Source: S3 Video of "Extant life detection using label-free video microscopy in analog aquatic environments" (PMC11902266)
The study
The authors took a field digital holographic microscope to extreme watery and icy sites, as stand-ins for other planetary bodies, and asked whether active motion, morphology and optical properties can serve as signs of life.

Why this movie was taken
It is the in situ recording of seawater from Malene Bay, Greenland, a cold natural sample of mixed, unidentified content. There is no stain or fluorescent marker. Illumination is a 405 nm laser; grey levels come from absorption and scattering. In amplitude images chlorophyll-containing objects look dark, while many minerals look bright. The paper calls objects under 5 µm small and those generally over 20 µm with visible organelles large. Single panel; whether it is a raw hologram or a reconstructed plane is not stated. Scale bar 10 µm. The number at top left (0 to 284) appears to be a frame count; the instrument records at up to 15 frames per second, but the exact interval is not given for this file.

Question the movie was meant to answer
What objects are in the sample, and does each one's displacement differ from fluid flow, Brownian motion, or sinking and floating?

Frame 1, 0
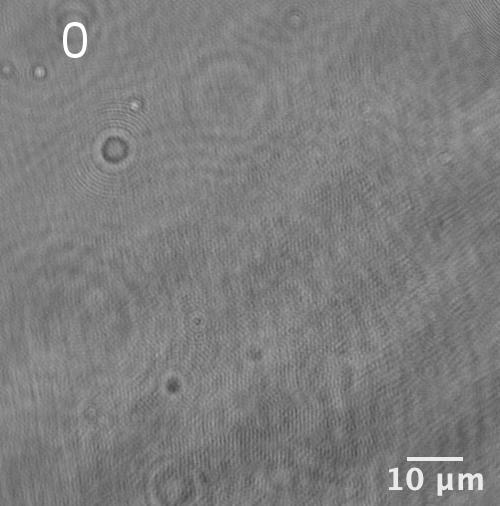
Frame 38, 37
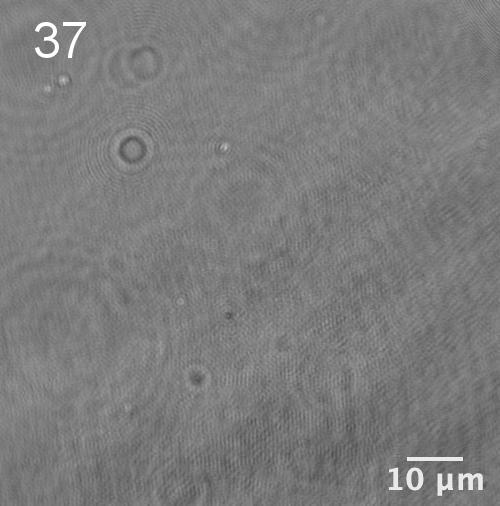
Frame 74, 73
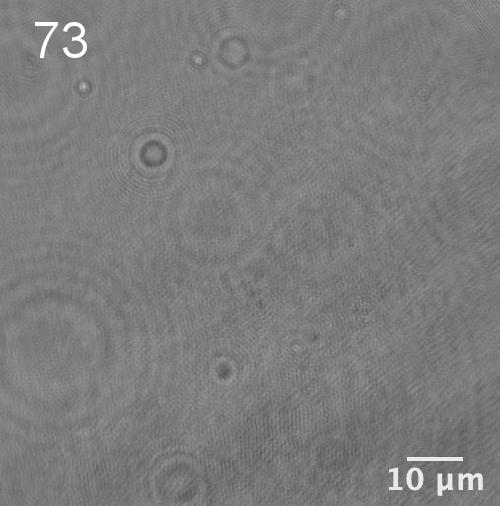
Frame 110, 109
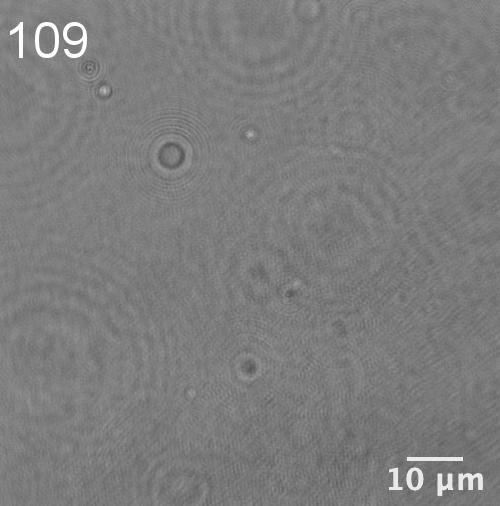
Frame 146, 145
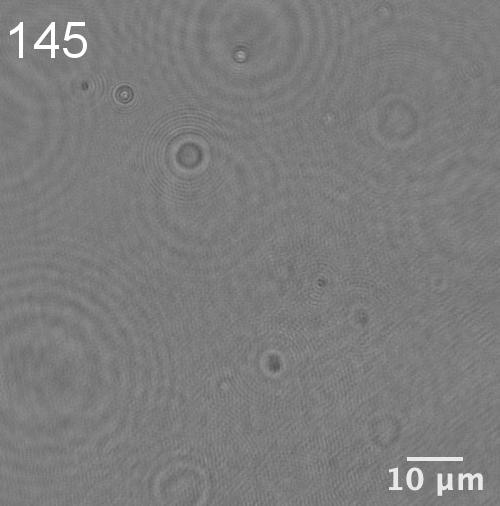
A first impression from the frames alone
Path curvature seems to switch handedness at each reversal, and short and long legs alternate. Seen: read by eye at roughly 8-frame spacing, the path splits into legs joined by near-180° turns at about counts 25, 73, 105 and 154. The legs before 25 and from 73 to 105 bend clockwise on screen. The legs from 25 to 73 and 105 to 154 bend counterclockwise. The middle legs last about 48, 32 and 49 counts, and the clockwise legs look somewhat faster even after allowing for drift. The leg after 154 does not clearly repeat this: it runs straight and then turns across the drift. Established knowledge: polarly flagellated bacteria near a wall can curve in opposite senses, or at different speeds, when the flagellum pushes and when it pulls. Inference: the sharp reversals and gradual curves described separately in the notes may be one two-state motor cycle near a surface. That favours a reversing bacterium over a freely steering flagellate.

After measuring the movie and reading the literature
Arctic seawater swimmer alternates reversals and sharp flicks
A tiny swimmer in Greenland seawater repeatedly backs up along its own path and then turns sharply by about a right angle, matching the run-reverse-flick pattern known from some marine bacteria, instead of steering along curves that switch sides at each reversal.

What could not be tested comes first: there is no depth, no visible flagellum and no species, so wall distance, push or pull and hook buckling are inference. The pattern rests on one long track, with two weaker ones.

The first reader saw a bright swimmer whose legs between reversals bend alternately clockwise and counterclockwise, and suggested a two-state bacterium curving near a wall. Full-rate tracking keeps the reversals but changes the bends. Frame numbers are file indices from 0.

The movie contains 41 padded repeat frames. With these removed, the cell reverses at about 26, 70, 105 and 153, by 169-178° after drift subtraction, and swims back almost along its own path. Each of the five legs contains an abrupt turn of 74-106°, at 16, 49, 94, 116 and 178. A broken line fits clearly better than an arc in four legs and barely in the fifth. All nine turns alternate, small and large. Reading every eighth frame probably smoothed the abrupt turns into curves.

Alternating handedness holds for four turns and fails on the fifth, and four alternating signs have chance one in eight. Bends left in the segments do not follow swimming state. Speeds are higher before the turn in four of five pairs, but reversed in the last, so a two-speed cell is not shown. Three complete legs cannot show short-long alternation.

A fainter swimmer in the field makes an 89° turn, a reversal and then only a 32° turn. In S12, the arrow-marked Badwater cell makes five reversals, each followed by an oblique turn of 46-123°, although the paper calls it run-reverse. That path also has gradual curves, and the first swimmer has one of -64°, so curving is present but not tied to reversals. S20 could not be tested.

The order matches the run-reverse-flick cycle of Vibrio alginolyticus and Pseudoalteromonas haloplanktis. By inference, the segment from reversal to flick is backward swimming and the next forward.

The source paper reports run-reverse motility and single polar flagella, and no passage on flicks was found. The earlier paper from this instrument describes zig-zag swimming in Malene Bay seawater. This is therefore a new case of a known behaviour, named less precisely by the authors, of modest interest. The decisive check is 3D reconstruction of the holograms with turn angles from many cells; turn lists without alternation would refute it.

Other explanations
1) Wall-induced curvature of opposite sense in push and pull (the first reader): about 7%. For: leftover bends of -64° and -32°, and curved stretches in S12. Against: the main turns are abrupt and leftover bend sign does not follow state. Decisive test, distance to the wall, could not be run without hologram reconstruction.
2) Plain run-reverse, as the paper words it, with random re-orientations: about 5%. For: the second cell's turn of only 32°; S20 shows reversals without resolvable flicks. Against: in the first swimmer the turn before each of its 4 reversals and after each of them is 74-106°.
3) Steering flagellate: about 3%. For: identity unknown, some gradual curves. Against: near-exact back-tracking, alternation, small bright object; the same group reports prokaryotes bright and photosynthetic eukaryotes dark at 405 nm.
4) Drift, frame repeats or tracking error: below 1%. Against: raw frames, step test and three drift corrections agree.
5) True left-right alternation of flick direction: not supported. Signs + - + - - here, - + in the second cell, - - - - + in S12.

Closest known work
PMC4728210 (opened), nearest by sample: same instrument group and site; Fig 7E caption reports 'zig-zag motility of a prokaryote' in Malene Bay seawater over 60 s, possibly a related recording (figure itself not viewed). No turn classes, alternation or flick in the passages read.
PMC4659942 (opened), nearest by behaviour: 3D tracking shows V. alginolyticus alternating 180° reversals and smaller flicks, and the pattern in Pseudoalteromonas haloplanktis. Same motif; differs as laboratory cultures in 3D with large numbers.
Abstracts only: PMC3707849 (three-step flick in V. coralliilyticus), PMC4640873 (forward and backward intervals and flick in V. alginolyticus), PMC12173485 (run-reverse often recorded in the ocean).
Left as new: only that the second turn class and its alternation can be measured in this field recording.

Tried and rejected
Two early trackers lost the cell or jumped to static objects; replaced by a waypoint-guided path search. The second cell was dropped after index 110, where the track jumped to a non-swimming body; an earlier attempt jumped onto the first cell. An entry from the top at index 247 could be the first cell returning; not shown. In S20 the dot finder mostly picked noise (offset scatter 8.5 and 5 px against 1 px in S12), so it is not a negative. In S12 three mis-picked points were replaced by arrow tip plus median offset, so the reversal near 19 (138°) is less sure. Tests that could not be run: depth reconstruction, distance to wall, 3D turn angles, pooled statistics from many cells.

